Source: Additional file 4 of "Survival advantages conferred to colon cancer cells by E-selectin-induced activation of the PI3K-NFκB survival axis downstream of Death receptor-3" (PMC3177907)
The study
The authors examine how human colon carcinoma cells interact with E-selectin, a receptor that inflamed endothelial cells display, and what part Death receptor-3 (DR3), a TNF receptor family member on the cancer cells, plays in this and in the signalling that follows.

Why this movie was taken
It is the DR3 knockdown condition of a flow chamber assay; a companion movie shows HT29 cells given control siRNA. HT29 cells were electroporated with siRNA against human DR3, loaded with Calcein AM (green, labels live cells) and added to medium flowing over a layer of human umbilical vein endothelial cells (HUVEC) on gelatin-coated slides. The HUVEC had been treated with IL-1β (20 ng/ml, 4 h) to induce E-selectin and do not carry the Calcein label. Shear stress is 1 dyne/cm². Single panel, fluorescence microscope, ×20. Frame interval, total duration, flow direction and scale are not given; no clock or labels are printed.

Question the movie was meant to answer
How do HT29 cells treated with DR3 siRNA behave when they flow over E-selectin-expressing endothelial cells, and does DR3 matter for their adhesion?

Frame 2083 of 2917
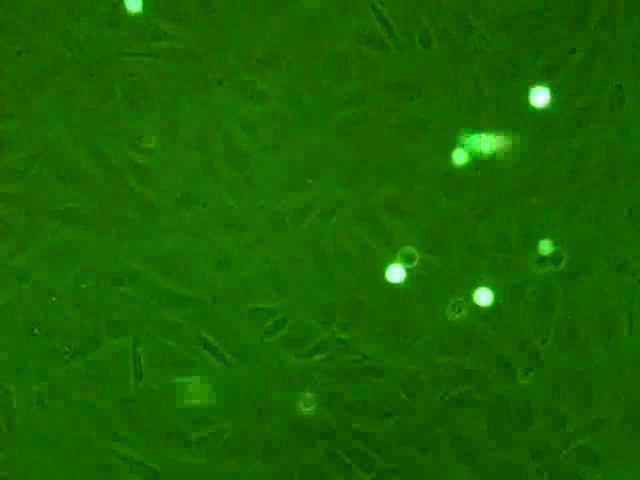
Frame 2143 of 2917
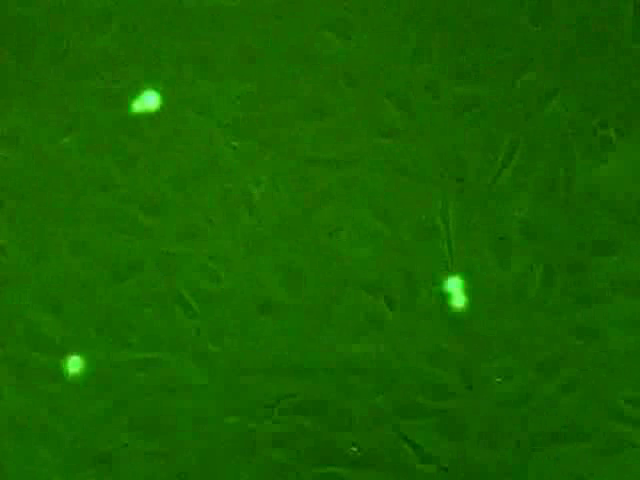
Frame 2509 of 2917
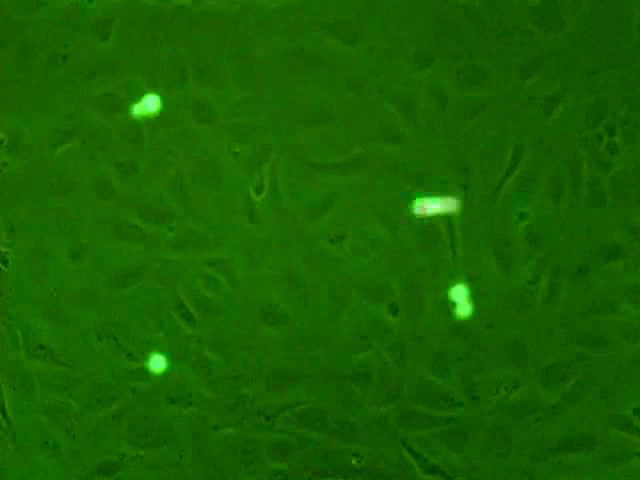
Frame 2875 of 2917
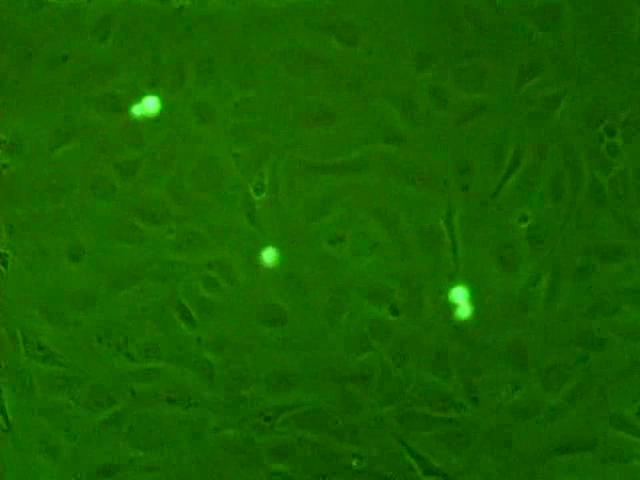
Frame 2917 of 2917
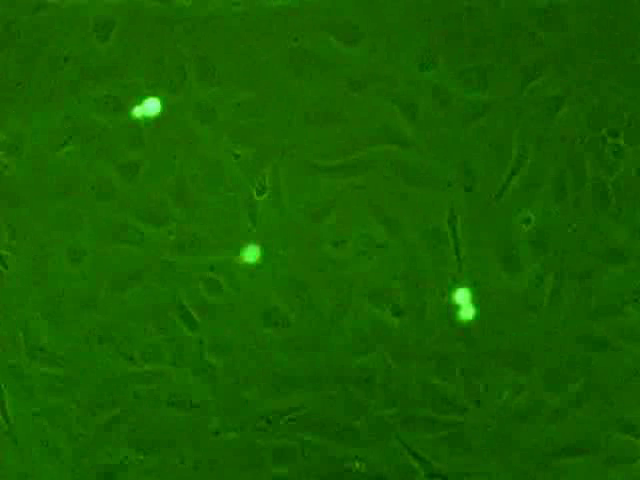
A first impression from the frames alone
A faint line extends ahead of slow rollers, on the downstream side, in two different cells. Seen: near 2500 a bright roller shows a faint straight line on its downstream side. Near 2917 a second, later roller shows another, perhaps three cell diameters long, while creeping. The anchored groups show no such line. Established: ordinary membrane tethers trail upstream, whereas rolling neutrophils at high shear can throw slings forward. Inference: this is either a sling-like membrane strand in a carcinoma cell at low shear, or a thin plume of Calcein leaking from a mechanically stressed cell. Motion lag would not easily explain it, since lag trails on the upstream side. Either explanation would be worth knowing.

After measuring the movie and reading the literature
Lines near rolling cells are fixed background streaks
The faint lines that seem to reach ahead of two rolling cancer cells belong to the still layer underneath: both were in place before the cancer cell arrived, and the first was still there after its cell had rolled away.

The first reader saw a faint straight line on the downstream side of two slowly rolling HT29 cells and proposed a sling-like membrane strand or a plume of leaking Calcein. The lines are in the pixels, but 2 of 2 are part of the background, not of the cells.

First, what could not be done. There is no membrane dye, impermeant dye, flow stop or uncompressed video. The second roller had not crossed its line when the film ended, so only the first can be tested after departure.

Both cells travel right to left, so the lines do lie downstream when seen. The test the claim needs is whether the lines exist without the cells. The first is visible at frame 2451, with the cell still about 160 pixels upstream; the cell rolls up to it and over it, and by 2531-2571 the line lies behind. After correcting for small stage shifts, both lines keep the same position. The first exceeds the 99th percentile of random positions in 25 of 25 frames before the cell came close and in 41 of 41 after it passed. The second does so in 92 of 99 frames before its roller arrived, and exceeds the 95th percentile in all 99. With the empty background subtracted, contrast ahead of the cells averages 0.86 and 0.92 grey levels, close to that behind them (0.73, 0.85) and to random places (0.64). An added line of six grey levels is recovered as about six.

Some measurements lean the other way. One of 19 frames of the first roller (2481) has a residual of 4.5, or 5.6 in a second analysis; its subtracted image shows compression blocks and no line. The first line also brightened from 17.9 to 22.6 near the cell's arrival, but it stayed bright after the cell left, which fits the focus adjustment better.

In the three companion movies, 2 of 375 testable moving-cell frames scored high; neither showed a cell-attached line.

That the streaks are edges of endothelial cells is inferred from appearance. A short stub on the second cell is real but is one weak case of unknown cause.

The passages read in the paper and Figure 1 give adhesion counts and no such lines. The nearest known result, slings of neutrophils at 10 dyn/cm² (PMC4928115), finds no counterpart in these two cells. Nothing new remains.

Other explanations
1) Sling-like strand thrown forward. For: orientation only. Against: both lines pre-date the cells, A's stays when A leaves, no consistent residual. About 1%.
2) Calcein plume from a leaking cell. Against: same evidence; a plume would travel with the cell. No impermeant dye, so leak itself is untested. Below 1%.
3) Material laid down by an earlier roller on the same track. Cannot be tested on this patch before frame 2331. It would still not be a strand of A or B. About 1%.
4) Codec or passing streak. Does not make these two lasting lines; does explain at least one isolated high score in S3.

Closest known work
PMC4928115 (opened, abstract and passages): mouse neutrophils on P-selectin at 10 dyn/cm² form rear tethers, some of which become front slings. Same: a line downstream of a selectin roller. Different: here carcinoma cells at 1 dyne/cm², and the line is background. Nothing is left as new. Seen only as search abstracts, not opened: PMC8230032, review of neutrophil tethers; PMC4694797, pancreatic tumour cell tethering and rolling on E- and L-selectin.

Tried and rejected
Residual downstream versus upstream after background subtraction, with an injected-line control: no consistent line. Frame-by-frame presence and position of the lines without the roller: present and fixed. Search of four movies for moving cells with a downstream line: 1 of 125 main-movie frames above 5 (frame 2481) against 5 of 125 upstream; high scores viewed show no cell-attached line. The main-movie search covered only static segments 1-401 and 2476-2876. Rotation of B's stub with the cell: outline too noisy to say. Not possible here: membrane dye, impermeant dye, flow stop, uncompressed frames.

